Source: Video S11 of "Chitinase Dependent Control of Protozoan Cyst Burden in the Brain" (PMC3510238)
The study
The authors examine how brain cysts of the parasite Toxoplasma gondii interact with mouse macrophages, and test whether AMCase, a mammalian enzyme that can degrade chitin (a component of the cyst wall), has a role.

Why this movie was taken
It is the mutant half of a pair; the companion movie uses wild-type macrophages. Cysts of Me49-RFP parasites (red), purified from brains of infected mice, are cultured in a 96-well plate with bone marrow-derived macrophages from AMCase-null mice, labelled with CellTracker green. Red reports the fluorescent parasites, including any outside a cyst; green reports the macrophages. Single two-colour panel, live imaging at 37°C, 5% CO2. The caption states 16 h with an image every 10 min, but the file has only 30 frames, so the real time per frame is unsure. No clock or scale bar is visible in the first and last frames; scale is not stated.

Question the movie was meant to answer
What happens to the cyst and to the surrounding macrophages over time when the macrophages lack AMCase?

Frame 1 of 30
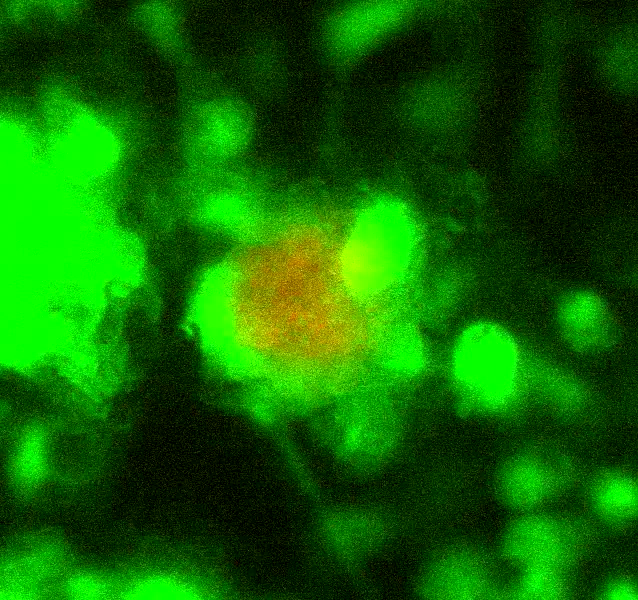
A Toxoplasma tissue cyst is a crowd of slow-growing bradyzoites sealed inside a modified vacuole, whose wall is rich in sugar polymers, including chitin-like material. In the brain this wall shelters the parasites for months. Here the purified cyst has no host neuron around it, so macrophages can touch it directly. Macrophages normally crawl toward foreign particles, spread on them and engulf or digest them, but a cyst is too large for one cell to swallow easily, so secreted enzymes could matter. AMCase cuts chitin, and these macrophages lack it; the movie asks whether they can still breach the wall and what becomes of them and the parasites.

At the start, the cyst appears intact: RFP parasites form one compact, grainy mass, with no clear RFP elsewhere. Several CellTracker-labelled macrophages already lie against it, two brightly labelled ones flanking it on opposite sides, so reaching the cyst probably does not require AMCase. RFP and CellTracker overlap where one of these cells meets the cyst, but out-of-focus overlap could explain this as well as uptake. Other macrophages are rounded or extend thin processes, and a dense cluster sits nearby. The wall itself is unlabelled, so its integrity can only be inferred from parasite containment.

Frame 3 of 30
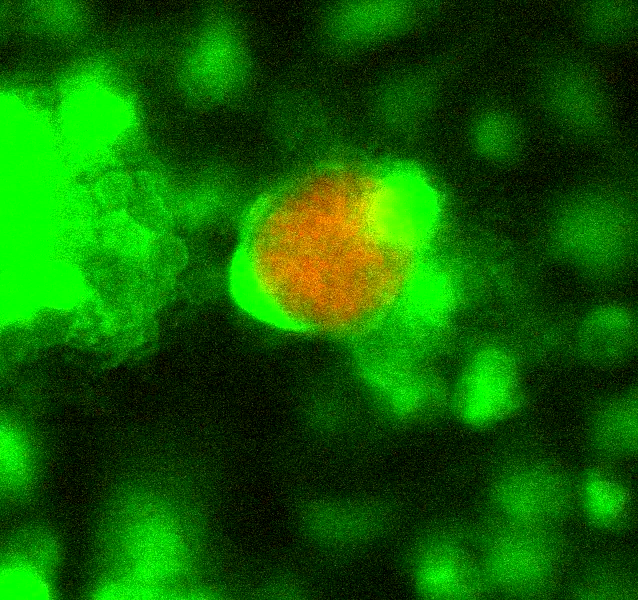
The AMCase-null macrophages are hugging the cyst without opening it. One has flattened against the wall, going from a thick cap to a thin crescent with a faint extension reaching further around the curve. This is what macrophages do on targets too large to swallow: actin-driven membrane spreads over the surface but cannot close around it (frustrated phagocytosis), which is probably happening here. The cell on the opposite side stays attached but first stretches along the cyst edge, then rounds up again. Its overlap with RFP fades and returns with these shape changes, which favours the cell lying partly over or under the cyst rather than having eaten parasites.

In the last step the cyst jumped about 0.4 of its own diameter away from the dense cluster while the rest of the field stayed nearly still, and both attached macrophages went with it. They grip the wall firmly enough to move with it, and may be pulling it.

The bradyzoites remain one round mass with no RFP outside, so the wall is apparently holding. The mass looks brighter and slightly smaller mainly because focus has improved, not because parasites have multiplied. Contact and spreading therefore do not seem to need AMCase; whether wall breakdown does is still open.

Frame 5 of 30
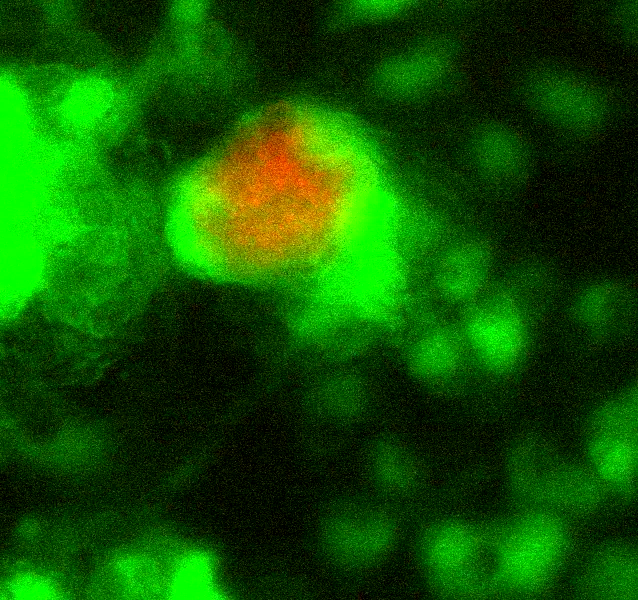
The AMCase-null macrophages are moving from touching the cyst to coating it. The rounded cell on its flank first flattened into a sheet curving over the cyst edge. CellTracker then thickened along that whole side, probably because neighbouring cells joined it, while the opposite macrophage kept its grip. The spreading supports the earlier view that the overlap with RFP comes from cells lying over or under the cyst.

The cyst then shifted toward the dense cluster, further than nearby cells moved, and its attached macrophages went with it. Crawling cells may be pulling it through their adhesions, although a loose cyst could also drift or roll.

The RFP mass is now less round, tapering at one end where a patch has little CellTracker over it. Squeezing, rotation, uneven coverage or a different focal plane could each explain this. No RFP has clearly escaped, so wall failure is not shown; the cells can recruit and spread without AMCase.

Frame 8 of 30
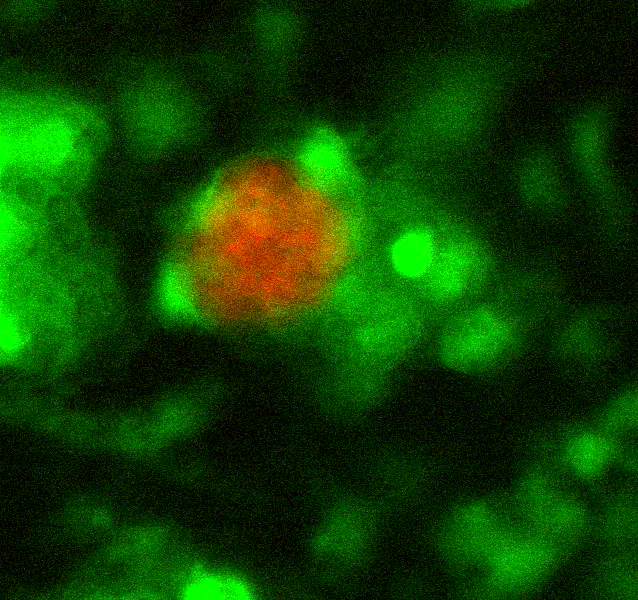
The AMCase-null macrophages keep hold of the cyst but do not build a lasting sheath around it. The thick coat on one flank separated early into a crescent and a wedge-shaped cell. The crescent then gathered into a compact cell still touching the edge, while the wedge gave way to a dimmer, spread-out group, probably thin or out-of-focus cells. On the opposite flank the attached macrophage changed shape repeatedly, and CellTracker now sits there as two patches. This looks like repeated spreading and retraction, as expected if cells cannot close around so large a target, so my earlier view of steady coating was premature.

The RFP mass is round again, so its taper was not lasting damage. With less CellTracker over it, its grainy parasite interior shows clearly, and no RFP has visibly escaped. In the last step the cyst shifted along the dense cluster, further than its neighbours; pulling or passive rolling could explain that.

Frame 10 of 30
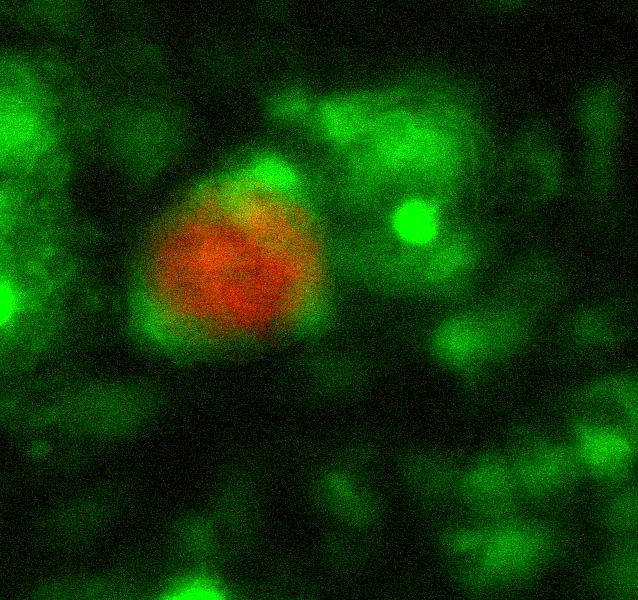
The AMCase-null macrophages are trading places on the cyst, some spreading over the wall while others let go. The compact cell on its edge was first replaced by a thin cap hugging the wall, with a separate rounded cell just off the cyst. Either the compact cell flattened as a neighbour moved in, or it detached and exposed a cell beneath. The cap then thickened and now overlaps the parasite mass broadly. On the opposite side, the attached macrophage stretched from a compact patch into a crescent along the wall. The dim group on the flank facing away from the dense cluster has largely withdrawn or left focus, while a brighter spread group appeared nearby, off the cyst.

This turnover supports repeated, incomplete spreading rather than engulfment. The cyst moved toward the dense cluster with its attached cells in the first step, then almost stopped. A small, brightly labelled rounded macrophage off the opposite flank was just as mobile but took its own path, so its distance from the wall widened by about half. The cyst therefore moves independently of cells that do not touch it, which makes pulling by attached cells plausible, though rolling is not excluded. The bradyzoites remain one round mass, with no clear RFP outside. The softer grain and uneven RFP probably reflect focus and overlying cells, so wall damage is still not shown.

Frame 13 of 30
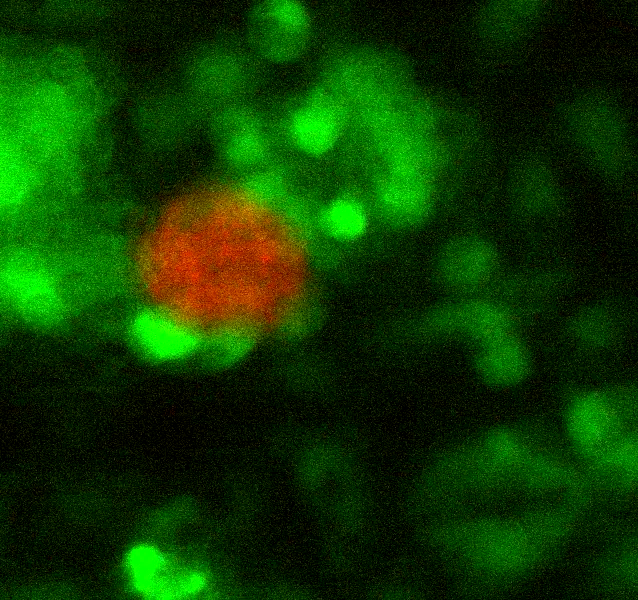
The AMCase-null macrophages stay motile on the cyst, gripping and releasing the wall without breaching it. The crescent-shaped cell first gathered into a thick patch, and next a rounded cell with a tail lay further around the cyst. A compact bright cell then appeared back near the original site with a dimmer neighbour. The cyst did not carry it there: these contacts shifted by roughly 50° and then 85° around the wall, while the parasites' grain pattern hardly turned. One macrophage may have crawled along the wall and returned; replacement by another cell is equally possible.

On the opposite side, the cap rounded up, stretched into a narrow contact, then mostly withdrew, leaving weaker CellTracker beside the cyst. The parasite mass beneath reappeared intact, so that overlap was probably a cell lying over or under the wall rather than uptake. In the last step the cyst moved back toward the dense cluster, and the nearby rounded macrophage, if it is the same cell, followed and closed about half of its gap. It may be responding to the cyst, though one step cannot show recruitment.

The bradyzoites remain one compact, round mass with no clear RFP outside. Macrophage activity has not visibly opened the cyst so far.

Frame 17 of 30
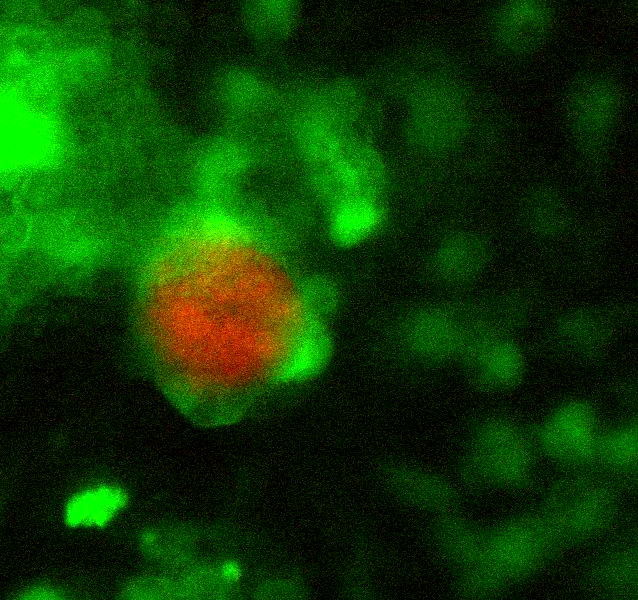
The AMCase-null macrophages are patrolling the cyst wall and spreading over more of it, still without visibly opening it. The bright compact cell slid step by step along the wall, rounding the side away from the dense cluster, then flattened against the neighbouring flank. It travelled about 95° around the cyst, whereas the grain of the parasites inside stayed recognisable and turned only about 10° overall. The macrophage therefore crawled over the wall; it was not simply carried by a rolling cyst. It ended next to a dimmer cell on that flank.

CellTracker then thickened on the side facing the dense cluster, and a thin sheet appeared over the opposite pole, probably spreading membrane. Meanwhile the cyst shifted away from the cluster. Its parasite mass elongated and then looked rounder; pressure, tilting or overlying cells could explain this, and no RFP clearly escaped.

The nearby rounded macrophage backed off again at once and then hovered at about its earlier distance without joining, so its brief approach was not recruitment. Away from the cyst, a bright macrophage separated from small labelled bodies, possibly death-related fragments, although small cells or debris could look similar.

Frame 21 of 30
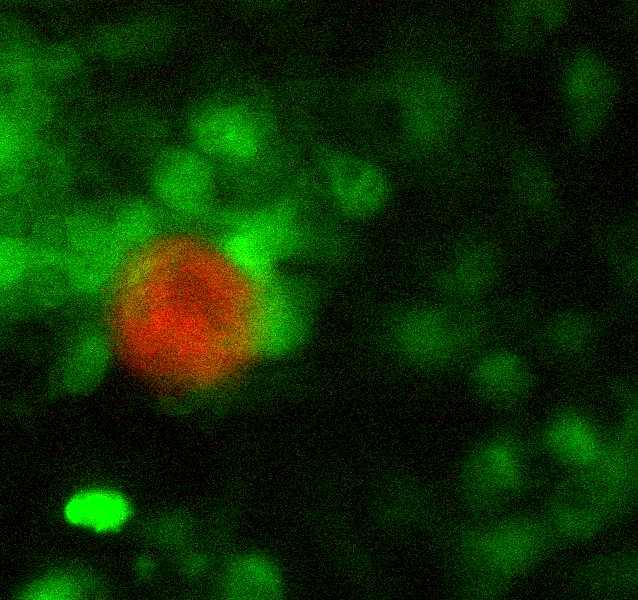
The AMCase-null macrophages are still exchanging places on the cyst, and this time recruitment is clear. The rounded macrophage that had hovered nearby, probably the same cell throughout, drew free of an elongated group just off the cyst, closed in as a compact cell, reached the wall and spread into a broad patch. It kept advancing as the cyst moved away from it, which favours active crawling over chance contact.

Other contacts were loosening. The bright cap facing the dense cluster dispersed, and the thin sheet on the opposite pole withdrew to a faint trace. The bright cell that had patrolled the wall briefly shifted around it, returned, and then became a broader, dimmer patch, probably by spreading or leaving focus. A dim cell on the cluster-side flank drew out and rounded up beside the cyst.

The cyst shifted sideways toward the cluster, rather than retracing its earlier path away from it. Its bradyzoites remain one round mass with no clear RFP outside; the darker interior patch could reflect focus or rotation. Persistent recruitment without visible release fits a block after contact, but a wild-type comparison is needed to blame AMCase loss.

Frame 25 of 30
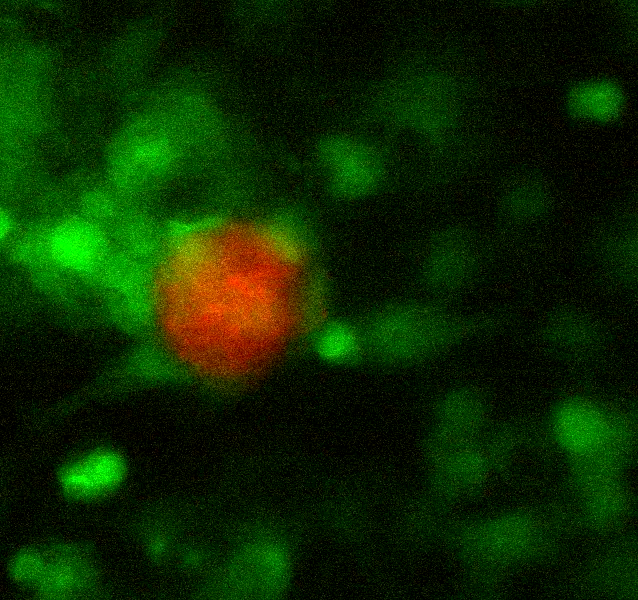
The AMCase-null macrophages remain loosely committed to the cyst, and even the newly recruited cell does not stay spread on it. Its broad patch appears to have gathered into a compact, bright cell, pulled slightly off the wall, then lengthened and travelled around the flank away from the dense cluster. It now sits beside a dimmer macrophage that has stretched toward the cyst and trails a thin process, as a crawling cell would.

Elsewhere contact is renewed: a thin CellTracker rim formed along one pole, probably spread membrane, then broke into patches overlapping the parasites. A cell on the cluster-side flank stretched into a spindle with a long tail, perhaps anchoring or pulling. The cyst meanwhile drifted steadily away from the cluster, though passive rolling remains possible.

The bradyzoites still form one mass. Its more angular outline could reflect pressure, rotation or overlying cells, and one tiny RFP speck at the rim, seen only now, is too slight to show leakage.

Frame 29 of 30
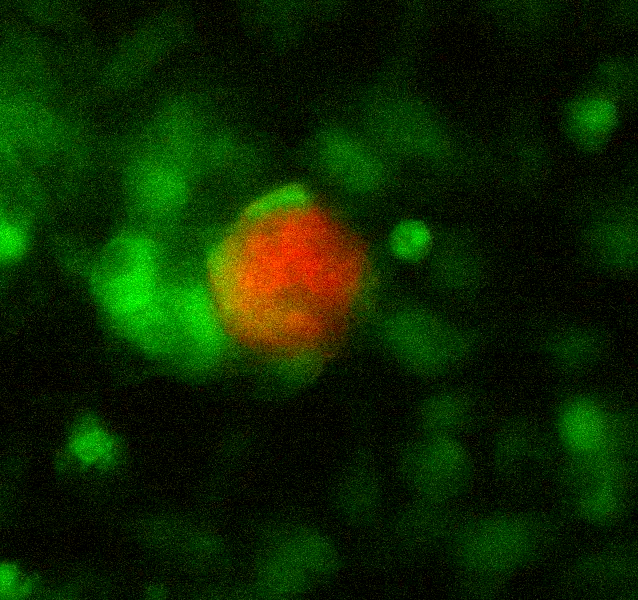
The AMCase-null macrophages are still following and gripping the cyst near the end of the movie, without visibly opening it. As the cyst moved further from the dense cluster, cells on that side advanced in the same direction and drew together into a bright, connected group pressed along the wall. The spindle cell lost its long tail and gathered into a dim, rounded body that stayed near the cyst, as expected when a crawling cell retracts its rear. These cells may be pushing or trailing the cyst, though passive movement remains possible.

At one pole, a patch of CellTracker changed size and then became a thick crescent hugging the wall, probably renewed spreading. On the opposite flank, the compact cell overlapped its dim neighbour, then rounded up away from the cyst, so its contact was temporary.

The bradyzoites remain one mass with no clear RFP outside; the earlier rim speck did not develop into leakage. These macrophages remain active around an apparently intact cyst, so failure to find or touch it cannot explain its persistence; blaming AMCase loss still requires the wild-type comparison.

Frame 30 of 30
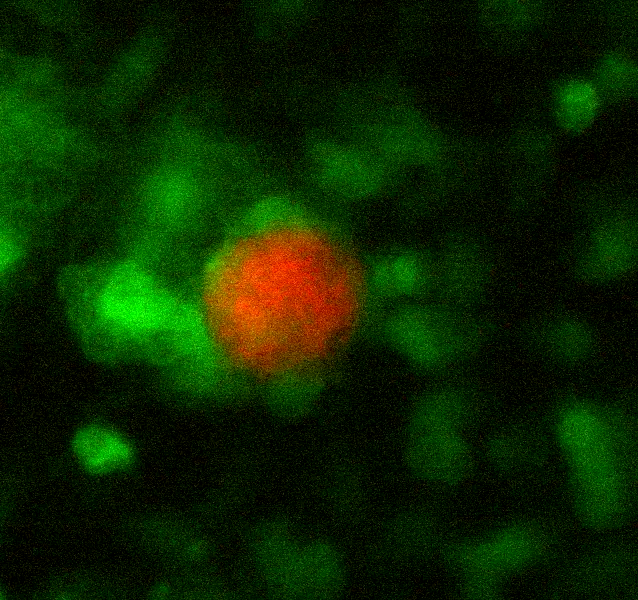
The AMCase-null macrophages end the movie as they began, gripping and re-shaping on a cyst they have not visibly opened. The crescent at one pole relaxed into a thicker, dimmer cap, and the CellTracker overlap along the flank facing the connected group shrank to a narrow rim, as expected if membrane retracts from the surface or leaves focus. The connected group stayed against the wall, its bright body gathering while a dim skirt, probably a spread lamella, extended behind. The compact cell that had rounded up off the wall now looks dimmer, with faint signal reaching the cyst, so it may be making contact again.

The cyst shifted once more, and the polar cap and the cell at the opposite pole moved with it, which fits adhesion.

The bradyzoite mass looks less angular, so its corners were not lasting damage. RFP inside it is still uneven, with a softer-edged dim area, which rotation, focus or overlying cells could produce. No clear RFP lies outside, and total RFP matches the first frame, so the cyst has not lost a measurable share of its labelled parasites. Contact, recruitment and spreading thus persist without AMCase, and no breach is seen; this one cyst cannot assign the cause alone, nor does containment prove the parasites are alive.

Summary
Toxoplasma bradyzoites persist inside a cyst whose wall contains chitin-like polymers. A macrophage meeting so large a target must spread over it or attack the wall from outside. Here AMCase-null macrophages were already touching the cyst at frame 1 and flattening against it by frame 3. They did not build a lasting coat: by frame 8 the early covering had broken up, and through frames 10–17 cells spread, retracted and crawled along the wall. A rounded macrophage that had hovered nearby joined and spread by frame 21, but had gathered up and moved around the flank by frame 25. The cyst jumped away from the dense cluster (frame 3), back toward it (frame 5) and finally away again (frames 21–29), often with attached cells. At frame 30 macrophages still held the wall, and the RFP parasites remained one mass. Its total RFP was unchanged; its apparent diameter was about 9% smaller, mostly after frame 24, which focus could explain. Thirty frames mean about 5 h at 10 min each, or about 33 min per frame if they span 16 h, so event times are uncertain.

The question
Without AMCase, macrophages still reach the cyst (frame 1), spread on it (frames 3–5) and are recruited to it (frames 17–21), yet the parasites stay contained through frame 30. Frames 8, 13, 25 and 30 show this best; the single RFP speck in frame 25 did not develop into leakage. The surrounding macrophages stay motile, and none is clearly seen filling with parasites or dying because of the cyst. The wild-type companion (Video S10, also 30 frames) differs sharply: its RFP mass breaks up around frames 8–11, RFP patches then lie among and over macrophages, and about 80% of the frame-2 RFP is gone by frame 12. The unlabelled pair agrees: the null cyst keeps its outline (Video S7) while the wild-type one loses its own (Video S6). In other work chitinase degrades the cyst wall and releases bradyzoites (PMC7056803). Together this supports a need for AMCase after contact, probably in breaking the wall. Each movie follows only one cyst, in one focal plane, with an unlabelled wall, so chance differences between cysts, small wall lesions and parasite death could go unseen.

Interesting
First, attached macrophages probably haul the cyst. It wandered about four of its own diameters in total and ended only 0.2 diameter from its start, while the field stayed nearly still; a cyst without macrophages (Video S2), after settling in the first dozen frames, shifted only about 0.1 diameter. Through frames 11–17 its grain barely turned, so it slid more than it rolled in the plane. I am fairly confident that macrophages move it, less so that they pull. Blocking actin or integrins, with beads as drift markers, would test it.

Second, contacts are brief, and even the recruited cell, which hovered for about ten frames before joining, did not stay spread (frames 8–25). Stalled engulfment or weak wall recognition could explain this. I am fairly confident of the turnover, not its cause. Contact times on wild-type, enzyme-treated and inert cyst-sized targets, with an actin reporter, would separate these explanations.

Third, the dense macrophage cluster loses most of its bright signal between frames 1 and 30, but CellTracker also falls to about a third elsewhere in the field and falls similarly in the wild-type movie, while total RFP here does not. Bleaching or dye loss therefore explains much of it; some dispersal or death in the cluster remains possible, with low confidence. Three-dimensional tracking with nuclear and death markers, plus a cyst-free control, would decide.

